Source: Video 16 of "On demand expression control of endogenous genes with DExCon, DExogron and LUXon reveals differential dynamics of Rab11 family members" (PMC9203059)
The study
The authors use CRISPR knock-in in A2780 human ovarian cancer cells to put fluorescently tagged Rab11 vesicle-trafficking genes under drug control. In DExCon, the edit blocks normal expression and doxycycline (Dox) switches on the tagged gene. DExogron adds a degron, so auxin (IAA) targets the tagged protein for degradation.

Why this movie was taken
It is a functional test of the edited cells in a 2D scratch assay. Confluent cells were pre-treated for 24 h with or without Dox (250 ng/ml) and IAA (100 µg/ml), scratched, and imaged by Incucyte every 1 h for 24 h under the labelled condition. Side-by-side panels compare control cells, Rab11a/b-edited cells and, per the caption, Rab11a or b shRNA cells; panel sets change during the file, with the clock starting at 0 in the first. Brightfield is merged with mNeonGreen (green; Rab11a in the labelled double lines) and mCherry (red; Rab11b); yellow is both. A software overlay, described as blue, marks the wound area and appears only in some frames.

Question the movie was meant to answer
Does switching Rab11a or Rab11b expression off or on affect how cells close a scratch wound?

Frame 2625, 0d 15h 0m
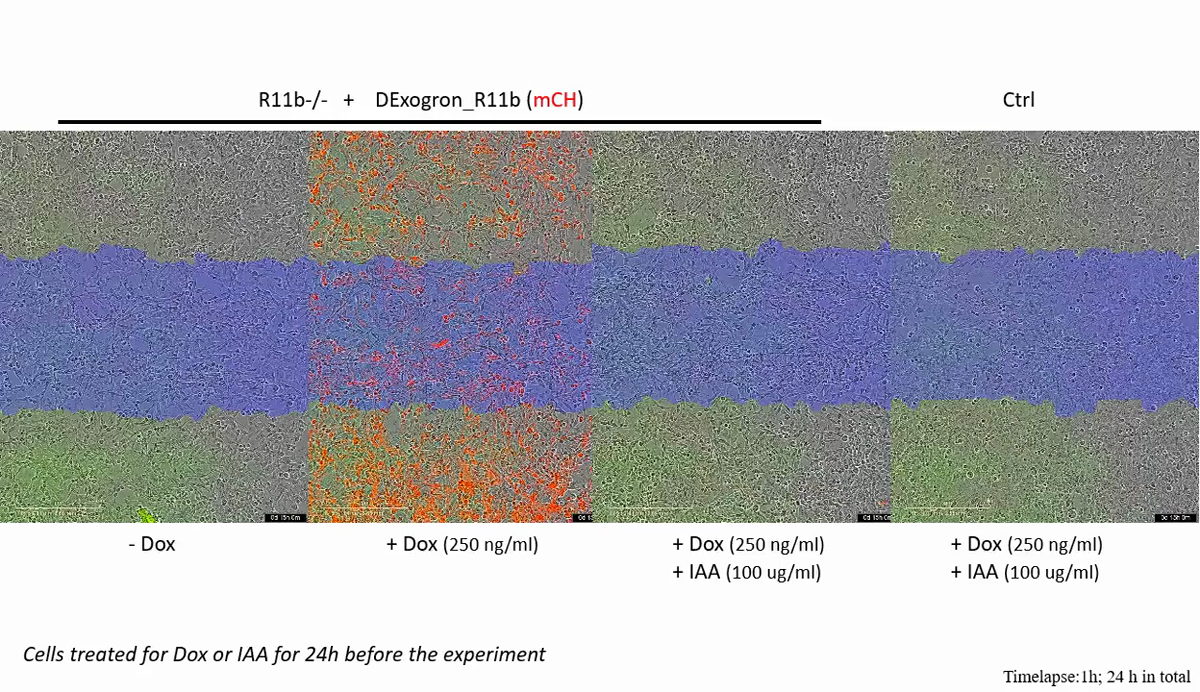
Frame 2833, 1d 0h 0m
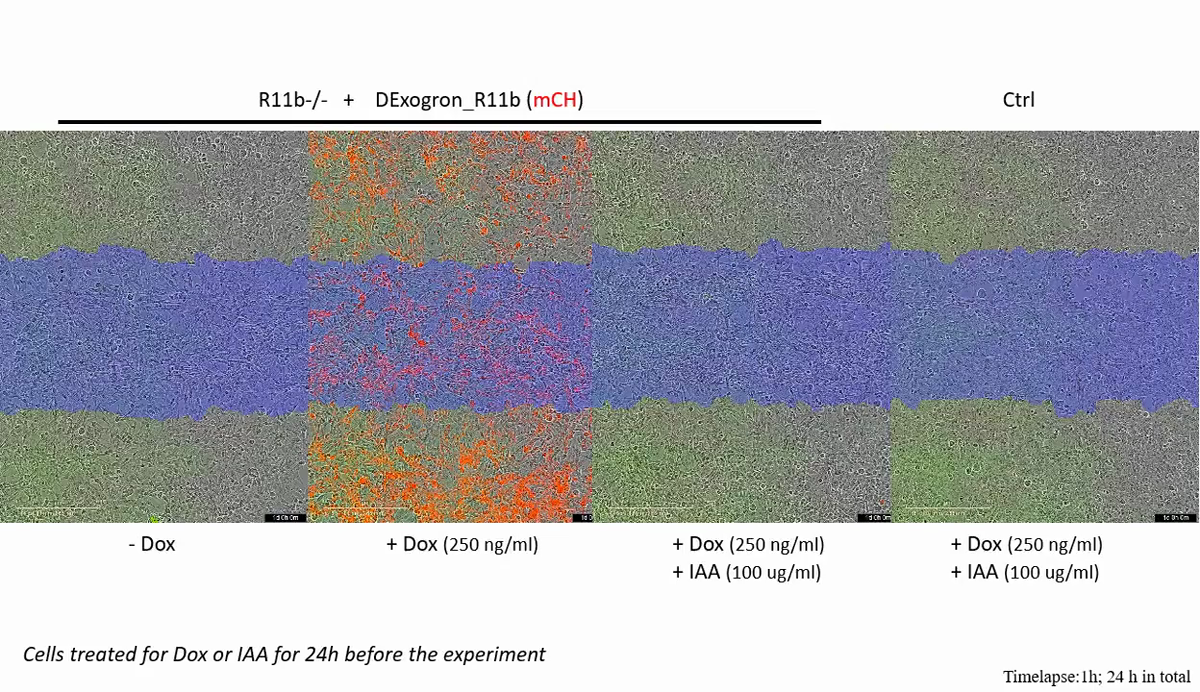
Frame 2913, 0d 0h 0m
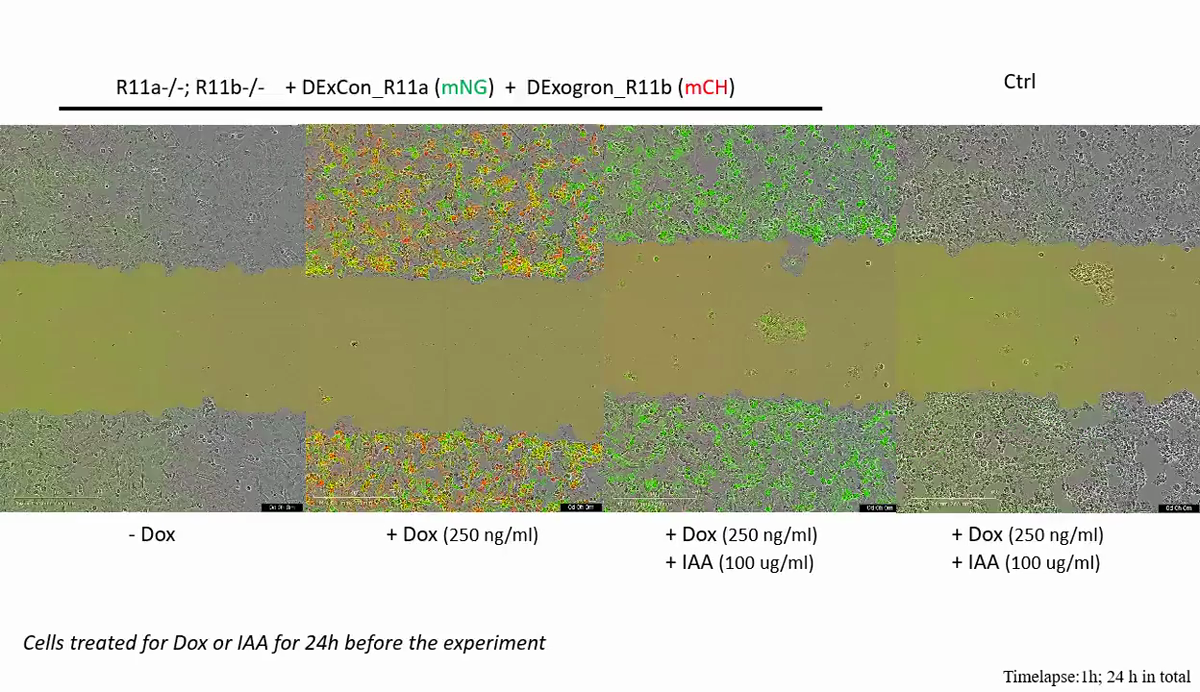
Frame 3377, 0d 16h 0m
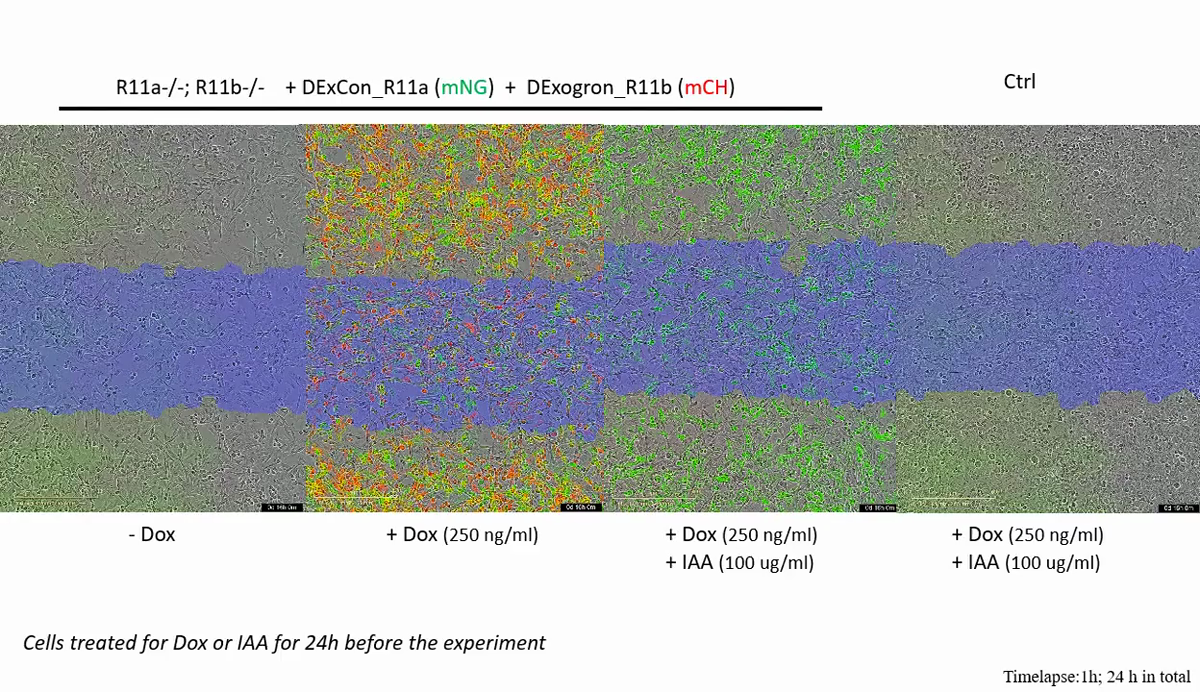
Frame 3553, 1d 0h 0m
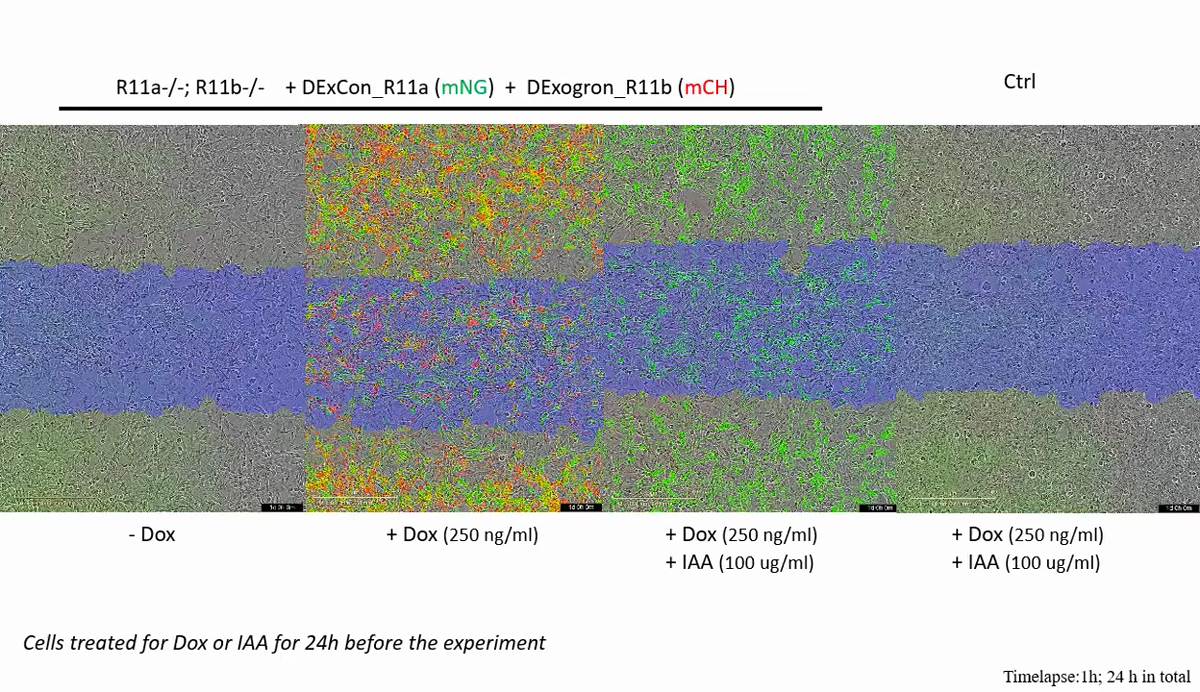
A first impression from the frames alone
Cells without both induced Rab11s lag from early on, while Rab11a alone accompanies normal closure. Seen: from similar starting gaps, undosed cells still have a continuous ragged gap at 8 h and isolated pockets at 11 h, while cells with both Rab11s, Rab11a alone, and the control are closed by 8 h. Inference: Rab11a is enough for crawling when Rab11b is degraded, and losing both exposes a shared recycling function. Caveats seen: the undosed sheet is flatter and sparser before any front moves, and stranded cells help the Dox-plus-IAA and control wounds.

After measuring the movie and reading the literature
Cells lacking both Rab11 proteins heal wounds late
In one scratch wound, ovarian cancer cells with both Rab11a and Rab11b switched off closed about four hours after three neighbouring wounds, but the paper already plots this delay, that well's sheet was also sparser, and the "Rab11a alone" well still has some Rab11b by the authors' account.

Cells with both Rab11a and Rab11b switched off close their scratch late in the set the first reader picked, but cause cannot be settled from this movie and the finding is already in the paper.

What is seen: four wounds start with nearly equal gaps (144-152 px). The undosed well closes at 12.9 px/h between 1 and 5 h; its three neighbours close at 20.7, 21.1 and 18.6. The neighbours are shut at 8 h, the undosed well at 12 h. Both of its fronts are slow, and the lag remains when columns with stranded cells are left out. That is one well per condition.

What counts against a pure Rab11 cause: I ran the density check the first reader asked for as far as the file allows. In 8 distinct non-fluorescent wells, sheet texture tracks speed regardless of genotype (|rho| 0.90-0.93), and the undosed well sits on that trend. It moves at 62 um/h, as does the untreated unedited well shown in sets 1 and 3. The wells come from different sets, so this is suggestive only, and sparseness could follow from the edit. In the other double-edited line, the undosed well is slower than +Dox (67 against 81 um/h) but not slower than its control (63); its later half-closure comes from a wider start. So 2 of 2 double lines speed up with Dox, and 1 of 2 undosed double wells is slower than control. Dox wells are faster in 4 of 4 edited lines.

The paper reports the effect with replicates: text, Figure 6F, and the figure supplement that appears to show this set. Doubling time is unchanged. Its second dataset is weaker, with the marked pair in this line ns. PMC3383995, opened, already found slow wound closure after Rab11 depletion in A549.

Untested: Rab11a sufficiency, since Rab11b is reduced but not absent under Dox+IAA, and shared recycling, since no cargo was followed here and 30 min transferrin recycling barely changed without the targeted Rab11s.

Readers should also know that control wells are reused between sets 1 and 3 and sets 4 and 5, so controls are not independent.

Verdict: observation confirmed; loss of both Rab11s about 50% as main cause in this well, sheet density about 42%; not new.

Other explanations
1. Sparser sheet or well state, about 42%. For: texture tracks speed in 8 distinct non-fluorescent wells, |rho| 0.90-0.93. The undosed well's speed (62 um/h, flat 0.27) equals the untreated unedited well shown in sets 1 and 3 (62-63 um/h, flat 0.19-0.33). Against: wells span sets, so plate, day and display differ; sparse look may be a result of the edit; fluorescent wells cannot be scored for texture; the paper's replicates agree with a Rab11 effect.
2. Dox or IAA itself speeds closure, about 5%. For: all three neighbours received Dox, and +Dox is faster than undosed in 4 of 4 edited lines (67 to 81, 90 to 94, 95 to 101, 62 to 98 um/h). Against: small in single lines; the paper's control median is unchanged by Dox.
3. Stranded cells, about 2%. Against: lag persists in island-free columns and in +Dox.
4. Starting width or display artefact, about 1% here. Widths match in set 5. It does matter in sets 1 and 2, where undosed edited wounds start 20-25% wider than control.

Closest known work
PMC9203059 (source, opened): the same wells and claim with replicates; nothing in the first reader's main finding is left as new.
PMC3383995 (opened), nearest independent paper: siRNA screen in A549 scratch wounds; Rab11-depleted cells moved more slowly and failed to close by 16 h. Same: Rab11 loss slows closure. Differs: cell line, knockdown, no inducible double Rab11a/b line.
PMC7295786 (opened): Rab11b recycles integrin beta1; its loss impairs adhesion signalling and spreading. Plausible mechanism; no scratch result in passages read.
PMC12003269 (abstract only): RAB11A/B redundancy in spindle dynamics, a different process.
PMC10514857 (abstract only): sources of variability in scratch assays.

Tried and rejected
Hole-filling segmentation undercounted the Dox+IAA gap at 3-4 h; replaced by per-column widths and medians. Raw px/h is not comparable between sets because magnification differs; scaled by the bars. Dark-spot counts in fluorescent wells are contaminated by the overlay, so the density test uses non-fluorescent wells only, with reused controls counted once. A Rab11-only explanation at 65% was lowered after that test. Repeated frames: hourly images are each held about 30 frames, so one frame per hour was used. True cell counts and single-cell speed are not possible at this resolution.

